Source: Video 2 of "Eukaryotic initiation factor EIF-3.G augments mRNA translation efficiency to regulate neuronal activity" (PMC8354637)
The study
The authors use C. elegans carrying acr-2(gf), a missense mutation in the pore-lining domain of the acetylcholine receptor subunit ACR-2 that makes this ion channel overactive. The channel acts in the cholinergic motor neurons of the ventral cord. They ask whether a mutation, C130Y, in the translation initiation factor subunit EIF-3.G changes the behaviour of these animals, and how it acts on protein translation in those neurons.

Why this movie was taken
It is one of a set showing freely moving worms of different genotypes on solid nematode growth medium: wild type (N2), acr-2(gf), the eif-3.G(C130Y); acr-2(gf) double mutant, and eif-3.G(C130Y) alone. This one is the acr-2(gf) single mutant, strain MT6241, with normal eif-3.G. It is a single greyscale transmitted-light view with no fluorescent marker. There is no printed clock, label or scale bar; frame interval and scale are not stated, and many frames in the file are repeats (about 151 of 1033 are distinct).

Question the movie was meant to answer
How does an acr-2(gf) worm move on a solid surface, and what are its body posture and body length like over time?

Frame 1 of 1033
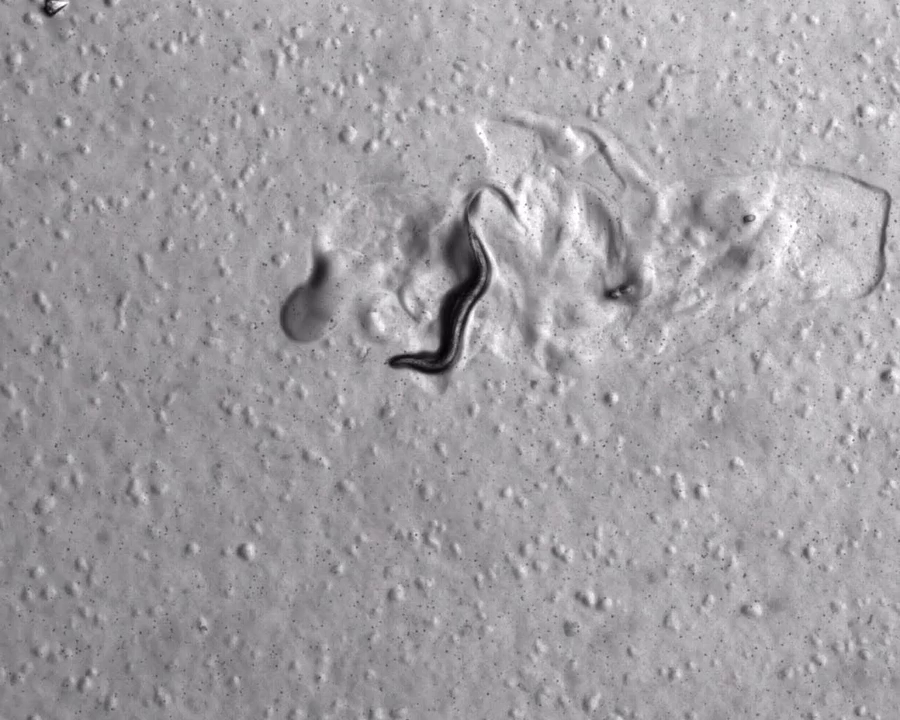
The animal is one *C. elegans* lying on its side on agar, moved by a simple circuit: cholinergic motor neurons in the ventral cord excite body-wall muscle on one side and also drive GABAergic neurons, which relax the opposite side. Alternating dorsal and ventral contraction, passed along the body, normally makes the smooth wave of crawling. ACR-2 is a subunit of an acetylcholine-gated cation channel on those cholinergic neurons. In other work, the gain-of-function pore mutation makes them overactive and weakens GABA release, so both muscle sides can contract together and the worm shortens in brief, spontaneous convulsions. Because eif-3.G is normal here, this movie provides the unsuppressed behaviour against which C130Y is judged.

At this moment the worm holds an S-shaped posture, with opposite bends along the body and a sharp one near the blunt end, probably the head; the opposite end tapers finely, as a tail would. Alternating bends mean dorsal and ventral muscles are contracting unequally at each level, so the basic patterning is at least partly intact. A single frame cannot show whether the wave is travelling or stalled, or whether the body is shortened; this posture serves as the reference for later length changes.

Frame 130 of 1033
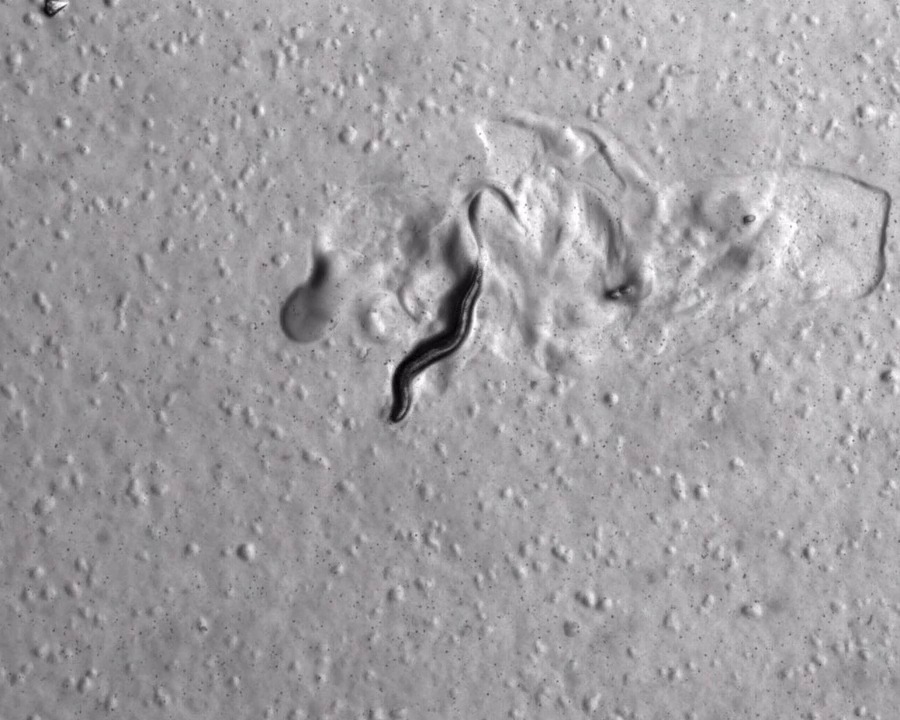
The worm crawls forward, then stalls and shortens. At first the blunt end turns through a new head bend and leads onto fresh agar while the body follows, leaving an empty groove behind the tail. This supports calling that end the head, and shows that cholinergic excitation and cross-inhibition still produce a usable wave. From about frame 69 the head slows, stops by 105 with only a small sideways flick, and then draws back very slightly, while the tail keeps sliding forward by roughly a tenth of a body length.

The two ends therefore converge, and by the end the body measures about 7% shorter than at frame 69, with its bends little changed in shape. That would fit growing co-contraction of dorsal and ventral muscle from overactive motor neurons. It is gradual, though, the trunk does not measurably thicken, and the nose hardly retreats, so it is not a clear convulsion; wild-type worms also pause.

The arc beyond the tail stays put as the worm leaves, so it is an old track, not body, and should be excluded from the length reference in the first note.

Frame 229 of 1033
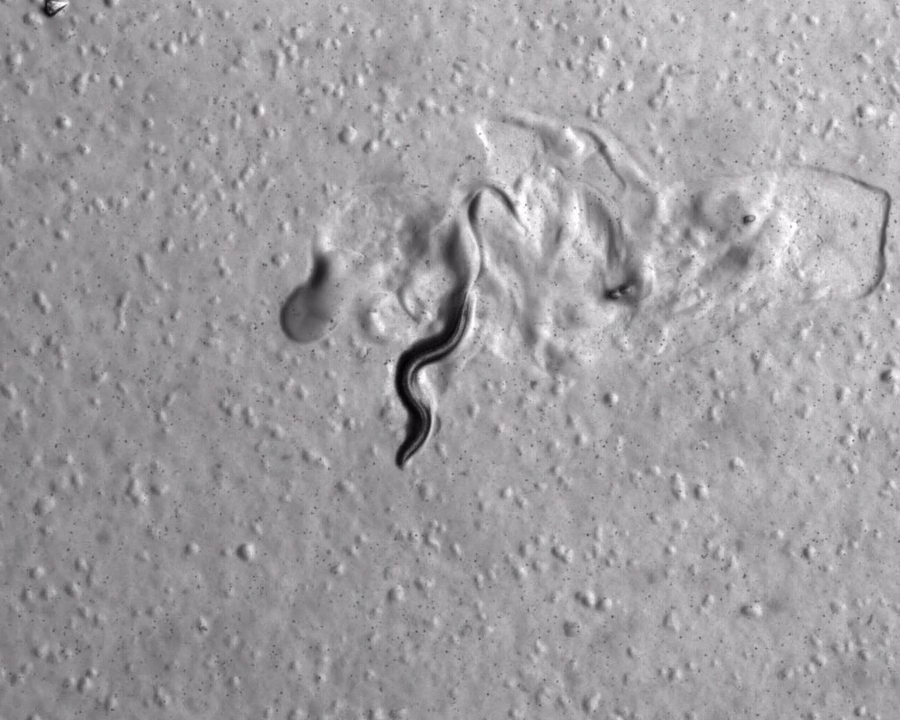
The worm regains its lost length early, as its head swings, and then crawls slowly forward again. By frame 155 the head has hooked round to one side and the body is back to its pre-stall length, although the tail has moved only a few hundredths of a body length. The head's gain at that moment therefore comes mainly from re-lengthening, which would fit dorsal and ventral muscles easing out of partial co-contraction, although the tail-groove boundary still limits the length estimate. The head then swings back the other way and pushes onto fresh agar, adding a new pair of opposite bends behind it, while the tail slips forward less than the head advances. Progress fades near the end, with little head advance from about frame 207.

Overactive cholinergic neurons have therefore not abolished alternating muscle drive; the worm moves sluggishly, without a clear convulsion. The older middle bend stays in place on the agar while the body passes through it, so the wave is moving tailward along the body.

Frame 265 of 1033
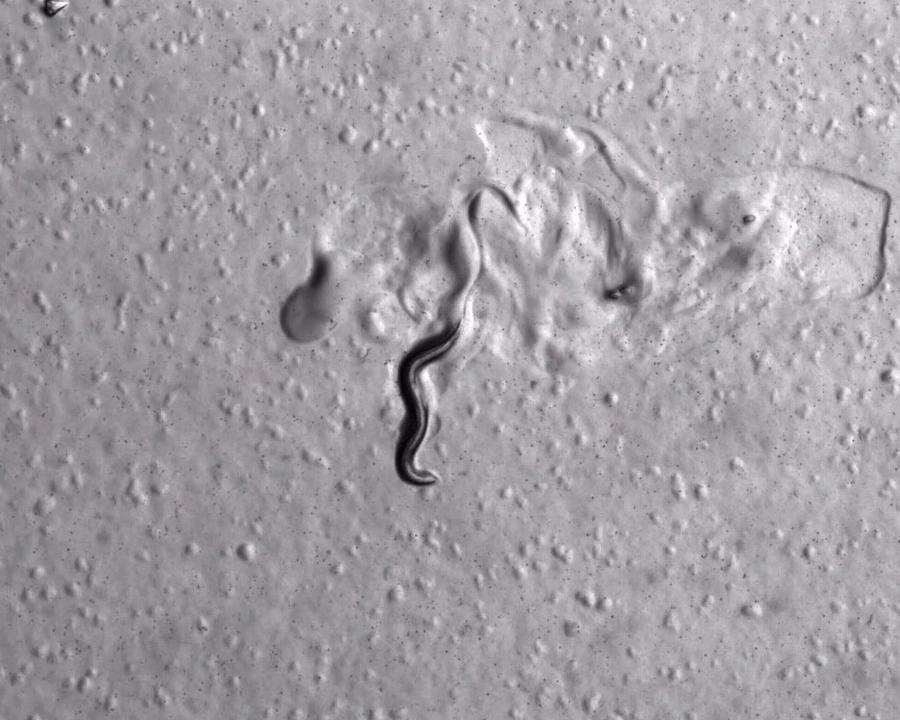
The worm resumes slow forward crawling by starting the next head bend, to the side opposite the last one. The nose first hooks slightly and hardly changes between frames 241 and 247. From about frame 253 the head swings across, and by frame 265 it is sharply bent almost at right angles to the body. Muscle on the newly concave side must now be shortening more than its opposite, so the head and neck circuit can still reverse its bias despite overactive ventral-cord neurons.

The rear follows, with the tail withdrawing along its groove about as far as the head advances, so thrust is reaching the whole body. The bend behind the head flattens and pulls away from its old imprint, so the body slips sideways a little as well as sliding along its track. Shallower bending would give less grip, possibly reflecting weakened cross-inhibition, but ordinary slow crawling could do the same.

Body length shows no clear change, so nothing here indicates a convulsion.

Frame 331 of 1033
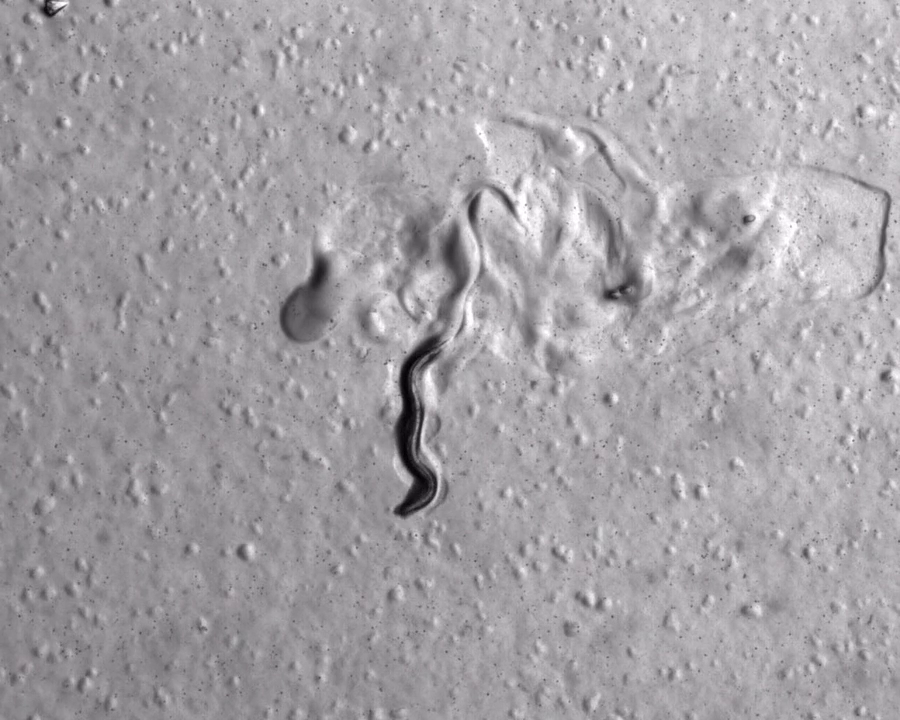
The worm completes another head swing and pushes slowly onto fresh agar, so its rhythmic crawling pattern is still running. The hooked head holds its bend to about frame 276, then uncurls and extends forward by frame 287. It points nearly straight ahead at frames 298–309 and is curled to the opposite side by frames 320–331. Head and neck muscle has therefore switched which side shortens more, and the previous head bend now sits just behind the head, as expected of a wave passing tailward relative to the advancing body.

The whole half-swing gains only a small fraction of a body length. The tail withdraws too, leaving more empty groove. Just behind the new head bend, the body has pulled away from its old imprint, so some thrust is again lost to sideways slip. Shallow bends and poor grip could reflect imperfect cross-inhibition, but slow wild-type crawling is not excluded. Advance is uneven, though repeated frames may exaggerate the pauses. Body length shows no abrupt shortening, so there is still no convulsion.

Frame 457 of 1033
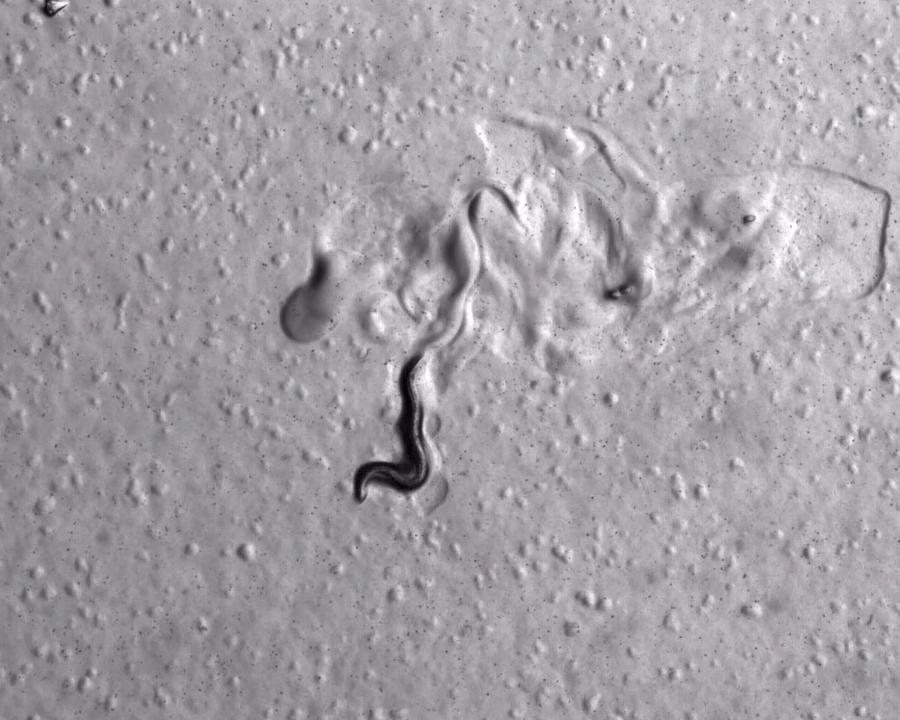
The worm makes a deep one-sided turn and then points its head in a new direction. By frame 352 the head bend has tightened into a hook. At frame 373 the head reaches outward and the nose begins to bend the other way, but by 394–401 it has curled back into a tight loop. At frame 415 the loop has lengthened, with the head lying against the body. It then opens, and by frame 457 the head leads roughly at right angles to the trunk, its nose bent the opposite way.

Such coiling requires strong shortening of one side while the other lengthens, the reverse of co-contraction, and body length is ordinary once the loop has opened, so this is not a convulsion. It also weakens my suggestion that poor cross-inhibition keeps the bends shallow, at least anteriorly. In other work, cholinergic SMD head motor neurons drive changes of trajectory (PMC8626090); whether this turn is ventral is unclear.

The tail moves forward by about a seventh of a body length until roughly frame 401 and then stops, so the second half of the turn is made by the front of the body swinging round a stationary rear. The turning part pulls away from its outer imprint as it does so.

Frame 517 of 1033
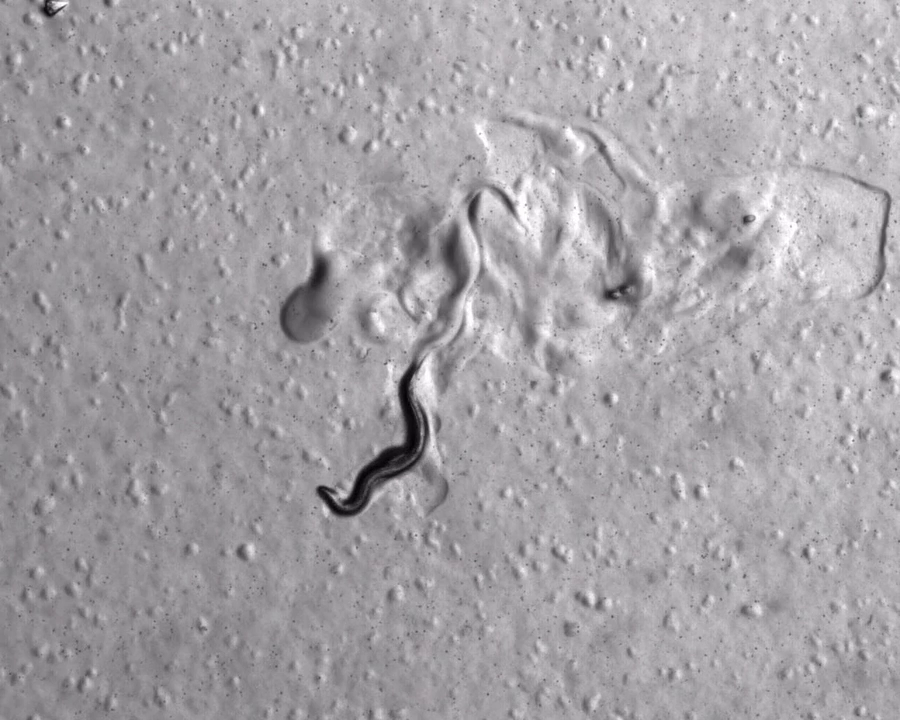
The worm returns from its deep turn to ordinary head swinging, on the new heading. The head unbends through frames 467–477 and reaches out nearly straight by 487. The nose then curls the other way from 497 and forms a clear hook by 517, toward the same side as the deep turn. Head and neck muscle has therefore switched bias again.

The bend left by the deep turn opens and shifts tailward along the trunk, and also backward over the agar, while the body peels away from its old imprint. A wave moving back over the substrate means slip: muscle drive is propagating, but only part of it becomes thrust. The tail accordingly withdraws very little, so most of the head's gain comes from unfolding the turn. Weak posterior bending from partial co-contraction could contribute, but so could poor grip on the agar.

Body length holds steady or rises slightly as the turn opens, so there is no sign of convulsive shortening.

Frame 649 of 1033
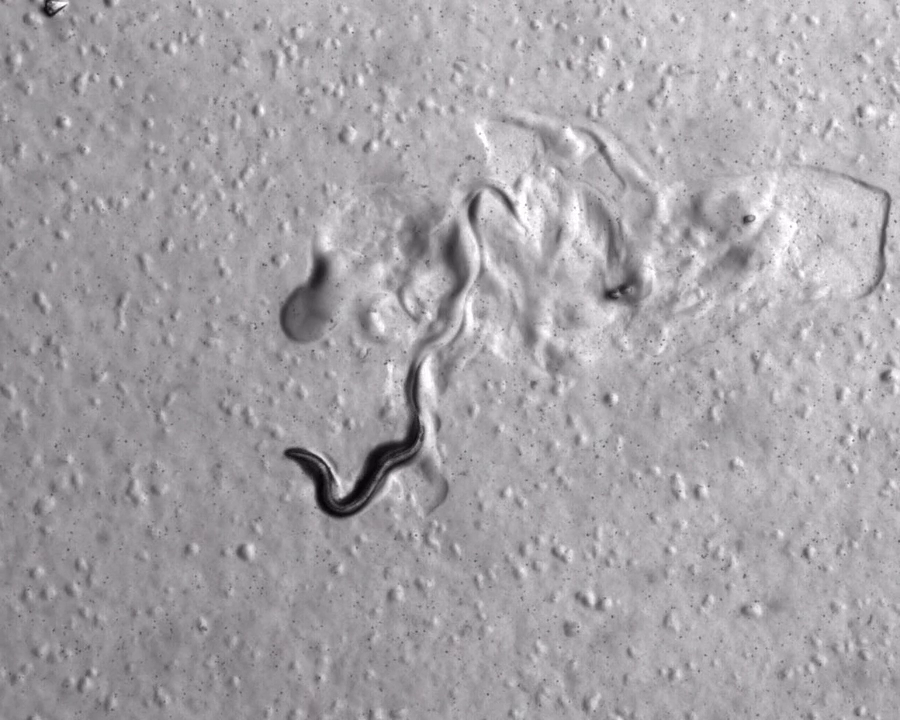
The worm possibly shows a brief, slight shortening here, then recovers and crawls forward. The nose reaches out at frame 539, is drawn in and curled by 555–561, and reaches out again by 579. Over the same stretch the tail slides quickly forward down its groove by about a tenth of a body length; it then stays where it is, slipping back barely at all, while the nose re-extends. The midline is about 4% shorter at 561 than at 541 and the trunk about 5% wider, both close to the limits of measurement. Weak dorsal and ventral co-contraction under excess cholinergic drive could do this, but a forward stroke of the rear while the head curls would look much the same, so I do not count it as a convulsion.

The crawling rhythm survives. The head curls deeply through 583–605, then the nose bends the opposite way at 627 and reaches out by 649. That deep bend stays nearly fixed on the agar while the body feeds through it, and the tail withdraws further down its groove. Slip is therefore much smaller than in the previous interval, so the circuit can still produce effective thrust.

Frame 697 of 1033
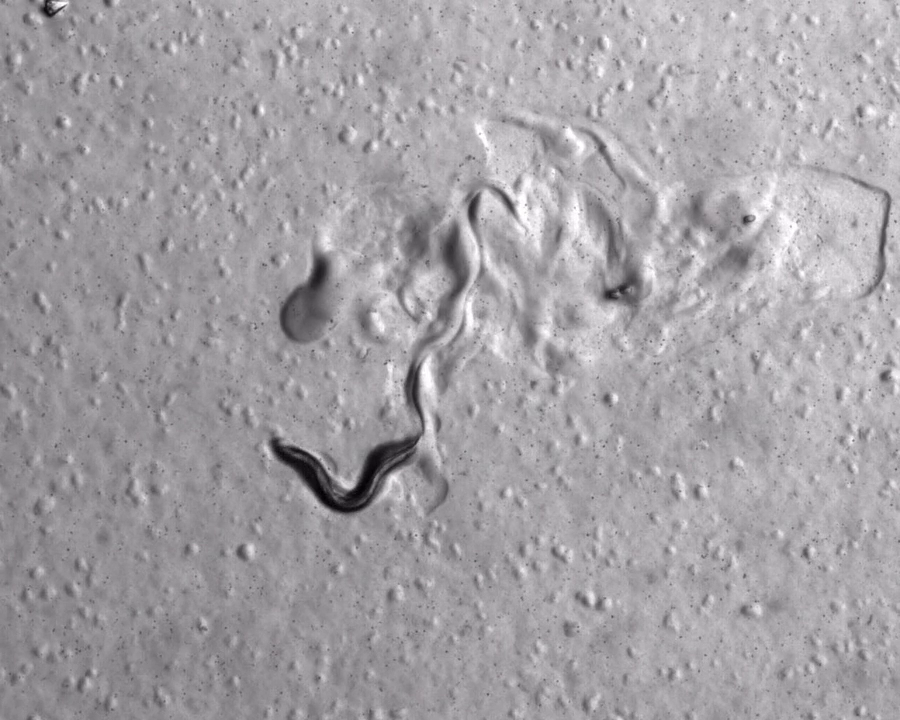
The worm makes a short advance, then stalls as its body shortens and thickens, a probable onset of dorsal and ventral co-contraction. The nose reaches forward until about frame 687, then draws back very slightly by 697, while the tail keeps creeping out of its groove. By the end the trunk is about a tenth wider than at 649–673, and the body about a twentieth shorter. The bend behind the head flattens and the mid-body bend opens, which should push the ends apart at constant length, so posture alone does not explain the loss.

Overactive cholinergic neurons driving both muscle sides while GABAergic relaxation is weak would produce both shortening and shallower bends. The change is gradual so far, however, unlike a sudden convulsion, and the tail-groove boundary leaves the amount uncertain. Small nose movements to alternate sides continue, so the head circuit stays active while forward thrust fails. Recovery is not yet visible.

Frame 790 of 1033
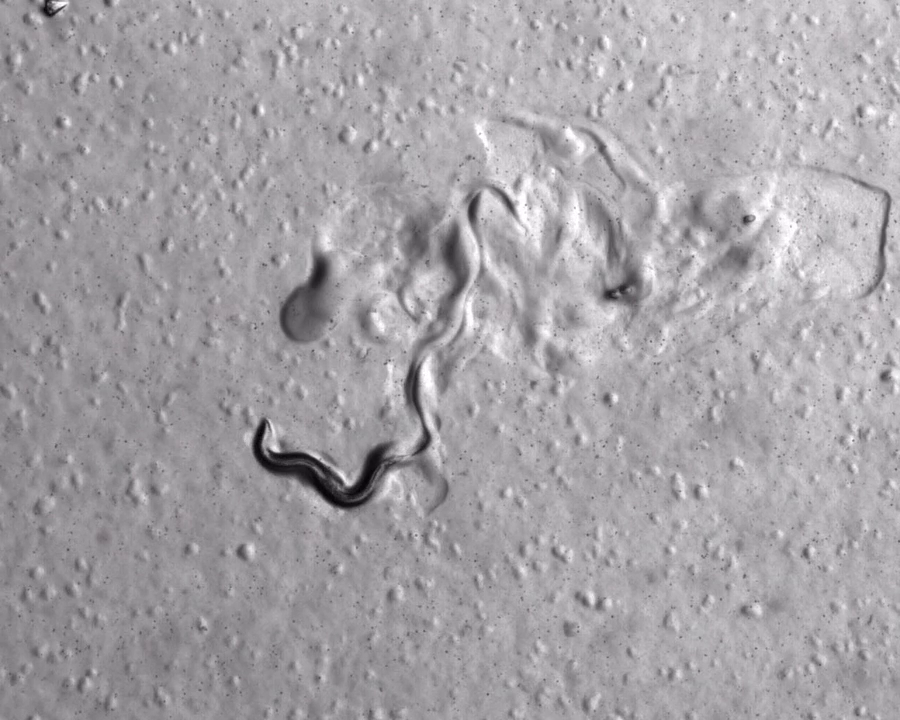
The worm abruptly contracts further, in the movie's best candidate for a convulsion, then relaxes, lengthens and resumes its head swing. Between two successive images, at about frame 705, the nose jerks back by some 7% of body length, leaving a mark on the agar where it had been, and the body falls to about an eighth below its length at 673, with the trunk still thick. The tail is not drawn in; it is pushed slightly backward into its groove, so a small backward movement probably adds to the nose's retreat. In other work, a convulsion in acr-2(gf) was scored as the nose moving back without the tail moving (PMC2787625), which this resembles. Transient dorsal and ventral co-contraction would explain it, although muscle activity itself is not seen.

The contraction holds until about 715. By 719 the head has already reached out again, and by 743 the body is close to its former length. The mid-body bend and tail stay almost fixed meanwhile, so the head's gain comes mainly from re-lengthening rather than crawling thrust. A new bend forms behind the head, the nose turns the other way from about 757 and hooks sharply by 790. From about 755 the tail also draws forward down its groove, by about a tenth of a body length, so whole-body advance is returning along with head alternation.

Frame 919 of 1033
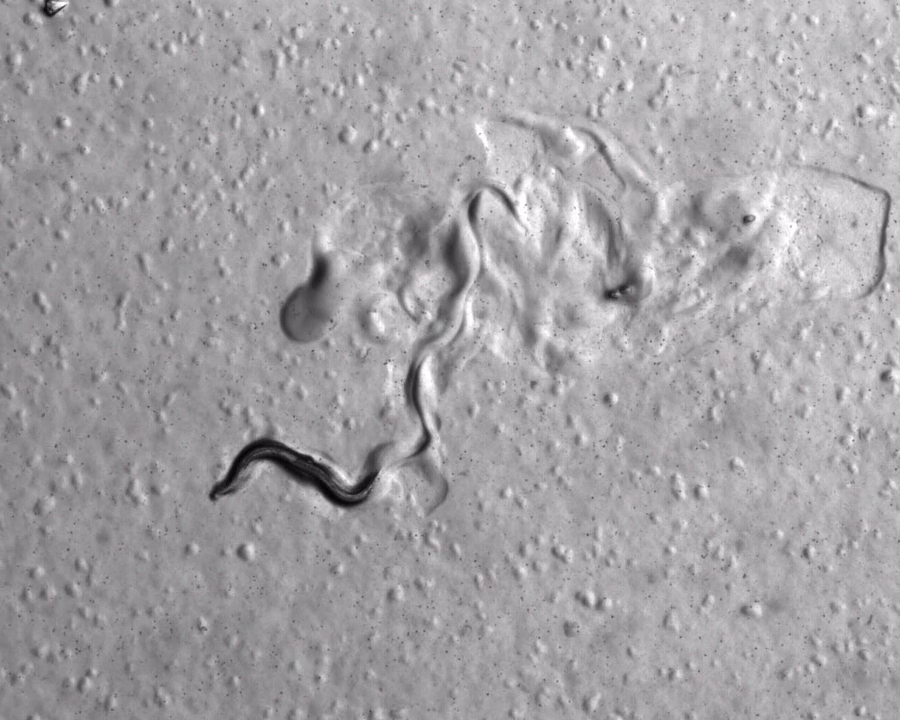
Forward crawling continues and settles after the probable convulsion. The head holds its hook through about frame 817, uncurls quickly by 837, then bends to the opposite side from 847–855 and pushes onto fresh agar, its nose tilting slightly back by 919. Head and neck muscle has reversed bias again, leaving a broad new bend behind the head.

The rear follows. The mid-body bend stays nearly fixed on the agar while the trunk feeds through it, so by 919 it lies nearer the tail, which has withdrawn down its groove by about a tenth of a body length. A small mark on the mid-body edge, possibly the vulva, moves forward by a similar amount from frame 863. Motor neurons along the body are therefore passing alternating excitation tailward with enough grip to make thrust, despite the overactive channel.

The trunk does not thicken, body length is ordinary by 919 and the nose is never jerked back, so I see no new convulsion.

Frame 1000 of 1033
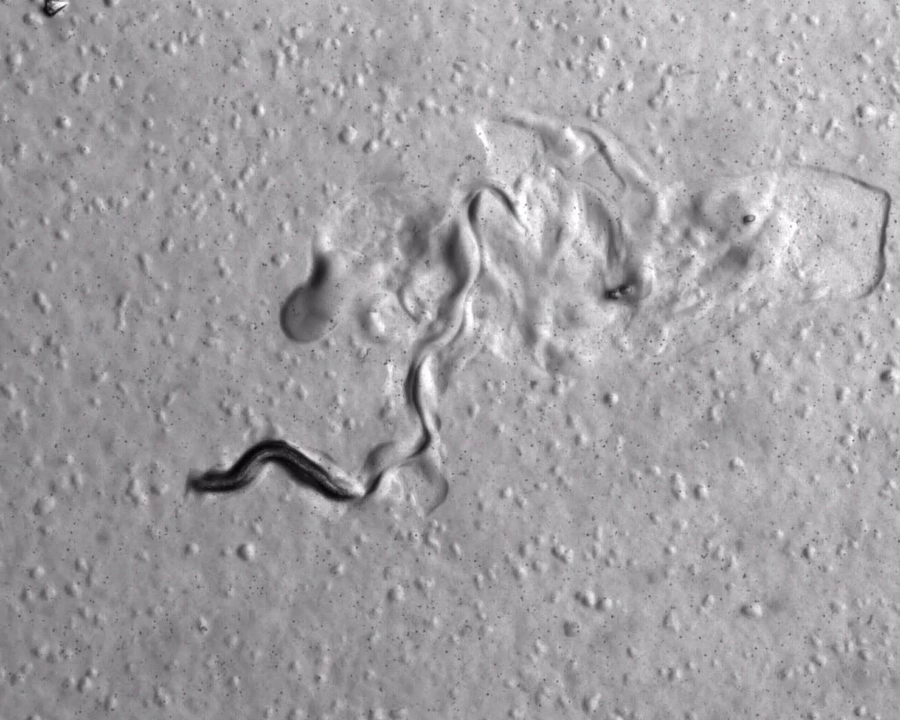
The worm takes one short forward step, stalls at the head, and then its rear slides forward behind the stationary nose. The nose hooks at about frame 941 and pushes onto fresh agar by 959, and the possible vulval mark moves forward with it, so the trunk shares the advance. From then to 987 the nose gains almost nothing, only tipping slightly to the other side, and the mark barely moves: small head movements continue while thrust fails.

From 987 to 1000 the tail slips forward by about 9% of body length and the mark by half that, while the nose stays put, lifts out of its downward tilt and blurs. The ends have therefore converged mainly because the rear moved up, and not because the nose was pulled back as in the contraction near frame 705. The visible body looks more than a tenth shorter than at 987, but the nose is blurred, probably swinging or lifting out of focus, which exaggerates the loss, and the trunk is no thicker. Weak dorsal and ventral co-contraction under excess cholinergic drive could contribute; a forward stroke of the hind body meeting a stalled head is at least as likely. This is therefore only a doubtful shortening.

